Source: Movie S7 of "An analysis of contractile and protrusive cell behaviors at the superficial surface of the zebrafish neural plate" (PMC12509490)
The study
The authors film live zebrafish embryos in the prospective hindbrain region, during the transition from neural plate to neural keel, to study how individual cells and the tissue behave as the plate moves toward the midline.

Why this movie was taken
Other movies look at the superficial surface of the plate; this one is focused 8 µm below that surface, for comparison. The embryo carries a Cdh2-GFP transgene (shown in grey), which labels the cell-cell adhesion protein Cdh2 and so marks cell outlines; no mutation or treatment is mentioned. Most profiles at this depth should belong to cells that reach the surface, but a few may be deeper cells. Single panel, dorsal view, anterior at top; the yellow arrowhead marks the midline. Live confocal imaging, one frame every 6 s, 85 frames (about 8.5 min by that interval, although the caption gives 11 to 11.5 hours post-fertilization). No clock is printed. Scale bar 20 µm.

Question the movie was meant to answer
How do the outlines and areas of cell profiles at this depth behave over time?

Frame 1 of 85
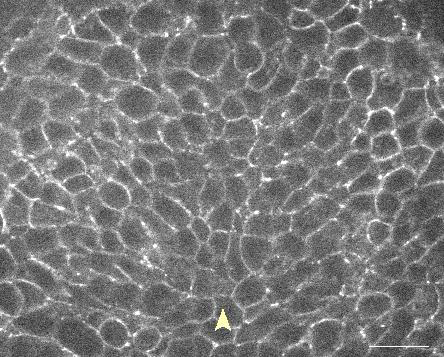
The prospective hindbrain is a sheet of neural plate cells converging on the midline, where the plate will sink and fold into a solid neural keel. Cdh2 (N-cadherin) holds these cells together by binding its counterpart on the neighbour, and is known to couple such contacts to cortical actomyosin. Cells can therefore pull on one another and trade neighbours without the sheet coming apart. In other folding epithelia, pulses of actomyosin shrink the superficial cell surface. This movie asks whether outlines 8 µm lower also fluctuate, shrink or stay steady. Each profile is a slice through a cell body, so its area can change because the cell redistributes volume along its depth or moves through the plane.

At the start, the cells are tightly packed but far from uniform, with profiles roughly 6 to 15 µm across. Many posterior and lateral cells are elongated obliquely, slanting toward the midline from both sides, as expected of converging cells, while several near the midline are small or narrow. Cdh2-GFP is patchy, with bright spots and stronger contacts around some anterolateral cells; blurred borders probably mark membranes crossing the plane at a slant. A few smooth, round profiles could be cells preparing to divide or deeper cells; one frame cannot distinguish them or reveal movement.

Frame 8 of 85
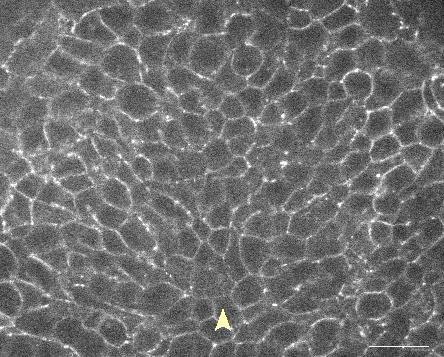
Over about 42 s, the neural plate cells remodel their outlines in different directions while the packing pattern largely holds. On the left flank, a smooth oval cell gradually becomes angular and more slanted. The cell just posterior to it widens at this depth, and the next one toward the midline gains a more complete outline. By contrast, an anterior cell near the midline rounds into an almost full circle, and a small midline cell narrows.

Such unsynchronised changes among neighbours argue against a simple whole-field focus shift. They probably reflect cells pushing and pulling on one another and shifting volume along their depth, although local movement through the plane could contribute. The oval cell's loss of roundness makes preparation for division less likely there.

Most Cdh2 contacts persist while bending, so adhesion is holding as shapes change. Convergence is already under way beneath this remodelling: cells on both flanks drift inward by about 0.3 to 0.4 µm, too little to notice by eye but in the same midline-ward direction across nearly all of the lateral plate, while midline cells stay put. I see no clear neighbour exchange or division yet.

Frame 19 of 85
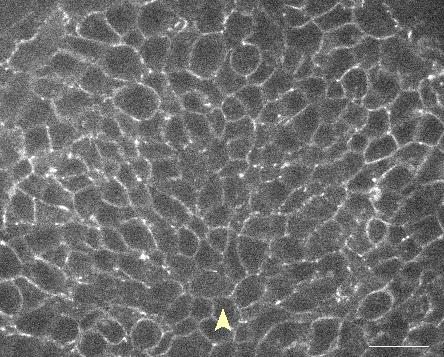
Neighbouring neural plate cells are trading space at this depth over about 66 s, without any shared contraction, as the whole sheet keeps sliding inward. On the left flank, one angular cell gradually narrows while the cell just lateral to it broadens and rounds. On the right flank, a polygonal cell becomes a smaller oval early in the interval and stays so. A posterior midline cell, by contrast, gains a clearer outline.

This pairing fits cells displacing volume sideways or along their depth, perhaps under uneven cortical tension. The slice cannot tell whether a narrowing cell is losing volume here or sliding through the plane.

Cdh2 signal has gathered into a compact cluster among right-flank cells, probably from crumpled or shortening contacts, although a small cell tip entering the plane could look similar. Many Cdh2 contacts remain recognisable, so adhesion holds during remodelling. The round anterior cell near the midline stays round without dividing. Both flanks move another 0.5 to 0.7 µm toward the midline, so neighbours reshape while being carried along together. I still see no completed neighbour exchange.

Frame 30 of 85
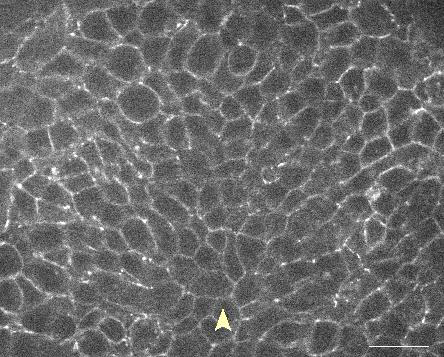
The neural plate cells keep reshaping over these 66 s, and some changes now reverse. The small right-flank oval becomes angular again, as expected of fluctuation rather than one-way shrinkage. Anterior to it, a small profile gradually opens between larger cells, probably as part of a cell widens into this depth or moves through the plane. An oblique right-flank profile becomes longer and more continuous toward the midline, perhaps reflecting cell stretching, although tilt could contribute.

On the left flank, a large anterior cell rounds up while keeping a complete Cdh2 outline, its corners giving way to a nearly perfect circle almost 14 µm across. Rising cortical tension could do this, and mitotic rounding is possible, but the cell has not divided. The older round cell near the midline has not divided either.

The compact Cdh2 cluster briefly looks ring-like, then loosens. That fits a small cell tip or membrane fold crossing the plane at least as well as my earlier preference for shortening contacts. Convergence continues at the same pace, with both flanks advancing about 0.6 to 0.8 µm.

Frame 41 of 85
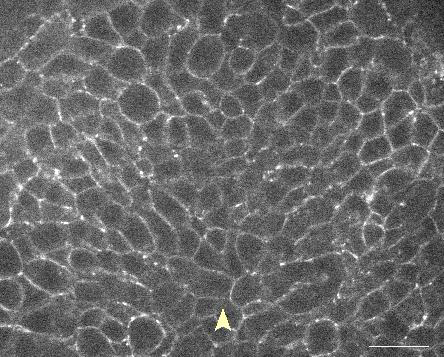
The neural plate cells keep redistributing their width at this depth over about 66 s, still cell by cell. In the posterior left plate, a cell with a ragged, speckled interior gradually becomes a smooth circle about 12 µm across. Its Cdh2-lined end or folded membrane has probably left the plane as a wider part of the body filled it; mitotic rounding is possible, but chromosomes are not labelled.

Near the midline, a small Cdh2 ring breaks into spots as a larger profile takes its place, consistent with a cell tip leaving the plane.

On the right flank, a strong contact shrinks to a bright point, perhaps a junction shortening toward a vertex, though no neighbour exchange is confirmed. The long oblique profile now shows a closed polygonal cell at its lateral end, so my stretching interpretation was probably wrong: more than one cell likely contributed.

The earlier round cells persist without dividing. Both flanks advance another 0.6 to 0.7 µm toward the midline, so this local remodelling rides on steady convergence.

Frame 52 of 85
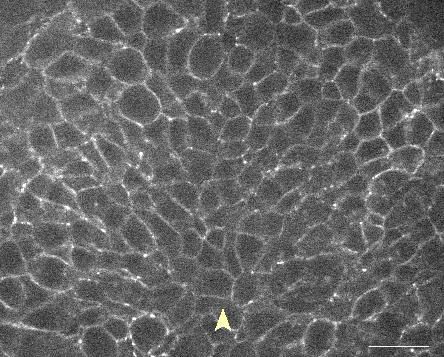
The neural plate cells are still reshaping individually over these 66 s, and the large round cell on the left flank begins to lose its perfect circle. It regains slight corners late in the interval while keeping its Cdh2 outline and its full width of almost 14 µm. Uneven pull from its neighbours could do this, but so slight a change leaves mitotic rounding open. Round cells near the anterior midline and in the posterior plate persist without dividing.

On the right flank, a dense Cdh2 spot gradually opens into a curved contact around a rounding profile. Adhesion protein is probably spread along a lengthening or unfolding contact, though a tilted membrane turning upright would look similar. Further anterior, a border sharpens between two large cells, with no rounding or pinching to suggest division; it has probably tilted or moved into the plane.

Several midline cells also gain clearer, polygonal outlines, consistent with wider parts of their bodies filling this depth, while one small midline cell narrows further, from about 31 to 23 µm². The wider packing holds without collective contraction, as both flanks move in by a further 0.8 µm.

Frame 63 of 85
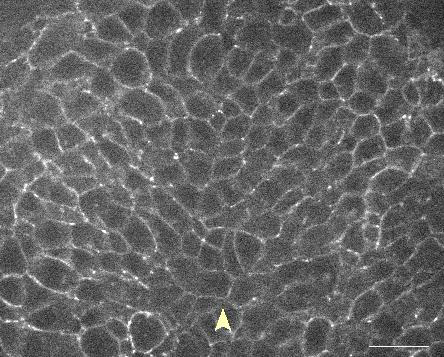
The large left-flank cell now stretches into an oblique oval, with its long axis pointing toward the midline. It is still nearly round for about the first 30 s and slants mostly in the second half, while its anterior neighbour stays rounded. A cell that rounds for minutes and then lengthens along one axis could be entering anaphase; uneven squeezing by neighbours or volume shifting along its depth would look similar so far, and no furrow is visible yet.

Other rounded cells relax: one in the posterior left plate becomes lens-shaped, and the small anterior midline cell turns wedge-like as its lateral neighbour gains a clear Cdh2 outline. Mitotic rounding therefore looks less likely for these two; the larger anterior oval persists undivided.

On the right flank, a small oval profile becomes distinct just posterior to a large cell, and a tiny Cdh2 ring opens near the midline. Neither shows pinching, so these are probably parts of existing cells widening or entering this depth. Most contacts persist without collective shrinkage, and both flanks move inward by another 0.7 µm.

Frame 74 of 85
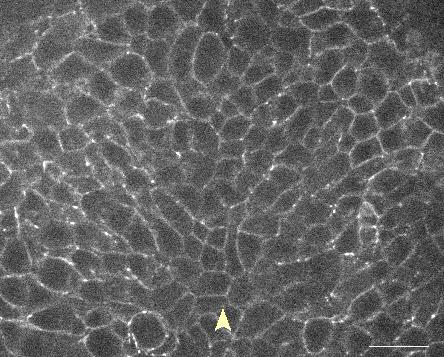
The left-flank cell that rounded and then stretched now appears to divide. It becomes dumbbell-shaped within about 20 to 30 s as its border folds inward on both long sides, at a kink on the anterior side and at a bright Cdh2 spot on the posterior side. The neck between them narrows from about 7 to 3 µm over these 66 s, leaving a rounded profile of about 80 µm² on the midline side and a fainter one lateral to it. Opposed indentations closing on one continuous cell interior are what a contractile ring would produce in cytokinesis, with the spot marking where neighbours are drawn into the furrow. Chromosomes are unlabelled, so neighbours wedging in from both sides cannot be fully excluded.

Elsewhere, the lens-shaped posterior left cell fills out again, and a more posterior cell smooths into a circle, where mitotic rounding remains possible. The large anterior oval narrows slightly, still undivided.

On the right flank, a column of small profiles gains Cdh2 signal across its interior as well as its borders, most simply from cell ends or slanted membranes grazing the plane. A tiny ring near the anterior edge fades, probably a tip leaving. There is no shared shrinkage, and the flanks move inward by a further 0.6 to 0.7 µm.

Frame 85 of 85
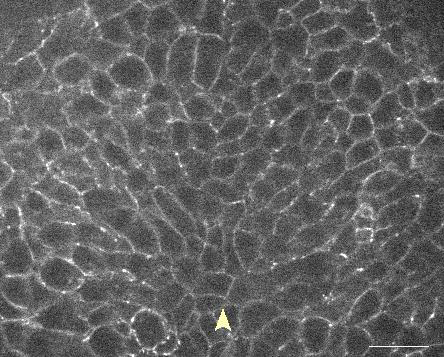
The left-flank cell finishes pinching in two. Within about 24 s the open neck closes, with Cdh2 signal now spanning it, and the two products settle side by side, one nearer the midline, each rounding up. Just after separation they measure about 85 and 66 to 69 µm², together close to the nearly 150 µm² of the cell before it pinched, as expected if one cell body had been shared between two daughters.

The long-lived anterior oval loses its roundness by a different route: within the first 12 to 24 s its curved border with the neighbour on its left straightens, leaving two elongated cells side by side. Pressure and tension across this contact have probably become more balanced. Because that border was already present, this is not a division.

On the right flank, the Cdh2-rich column shrinks as a broad oblique cell becomes outlined just lateral to it. Cell tips are probably leaving this depth while a neighbour's wider part fills it, though squeezing could contribute. An angular anterolateral cell on the left rounds, and a few small midline cells narrow.

Profiles end as they began, changing cell by cell without shared shrinkage, while both flanks converge by a further 0.7 to 1.1 µm. One plane cannot establish whether cell volumes changed.

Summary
Neural plate cells stay joined through Cdh2 contacts, which bend, lengthen and shorten while the sheet moves steadily toward the midline. Convergence is visible in every interval and grows with distance from the midline: over the movie, cells about 60 µm out moved 5.5 to 6.5 µm inward, cells about 43 µm out 3.5 to 5 µm, and midline cells hardly at all. At 6 s per frame the outer cells travel about 0.7 µm/min. That agrees with other work, where hindbrain plate cells turned about 0.11 degrees/min (PMC4022452), roughly the same speed on an embryo of this size, so the half hour in the caption is probably a stage range.

Meanwhile, individual cells widened, narrowed and rounded without synchrony. A large left-flank cell rounded by about 3 min, stretched by about 6 min, then pinched into two profiles by about 7.7 min (frames 30, 63, 78), almost certainly a division. In the posterior left plate, one cell widened from about 9 to 12 µm while its lateral neighbour shrank from about 77 to 21 µm². A curved border between two anterior cells straightened near the end. I confirmed no completed neighbour exchange.

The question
The movie answers most of the question. Outlines change continuously, and areas rise and fall cell by cell. Automatic outlines, which are crude where borders are faint, give a mean profile of about 65 to 69 µm² throughout, with no shared contraction. Some changes last: the posterior left cell grows (about 58 to 125 µm², frames 1 to 85), the small right-flank oval shrinks (55 to 23 µm²), and a small midline cell narrows (40 to 24 µm²). In earlier work, medial cells progressively shrink their dorsal surface one by one while lateral ones do not (PMC6372647); the midline cell fits that, but the shrinking flank cells show that small profiles at this depth need not mean the same thing.

The tissue itself is compressed by about 10% across the midline axis and 3% along the body axis. Since mean profile area does not fall, some cells or cell parts probably leave this plane, as expected of a deepening plate. A single plane cannot separate constriction from volume shifting along the cell or from cells crossing the plane, nor tell deeper cells from surface-reaching ones. In the companion surface movie the plate converges by a similar 4 to 6 µm over as many frames, so the two levels probably move together.

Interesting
First, the left-flank cell appears to divide amid convergence. Its neck closes from both sides, and the two products together match the area of the mother (about 150 µm²; frames 41, 66, 78). I am confident of the pinching and fairly confident of the division. Yet the anterior neighbour of this cell stays round and about 13 µm wide throughout without dividing, so roundness alone does not predict mitosis. The posterior left cell, round and almost as large as the mother, is a further candidate. A histone reporter and longer filming would decide.

Second, the small right-flank profile shrinks while its Cdh2 outline becomes conspicuous (frames 1, 41, 85). It could be a cell narrowing here and concentrating adhesion, or a tip leaving the plane. I am confident of the shrinkage, not the cause. Mosaic membrane labelling with fast z-stacks would show the whole cell, and a myosin reporter would test for constriction.

Third, the anterior oval's curved border becomes nearly straight (frames 63, 85). Pressure differences between the neighbours may have evened out, though membrane tilt could contribute. Laser ablation of curved and straight contacts would compare their tension, and z-stacks would test tilt.

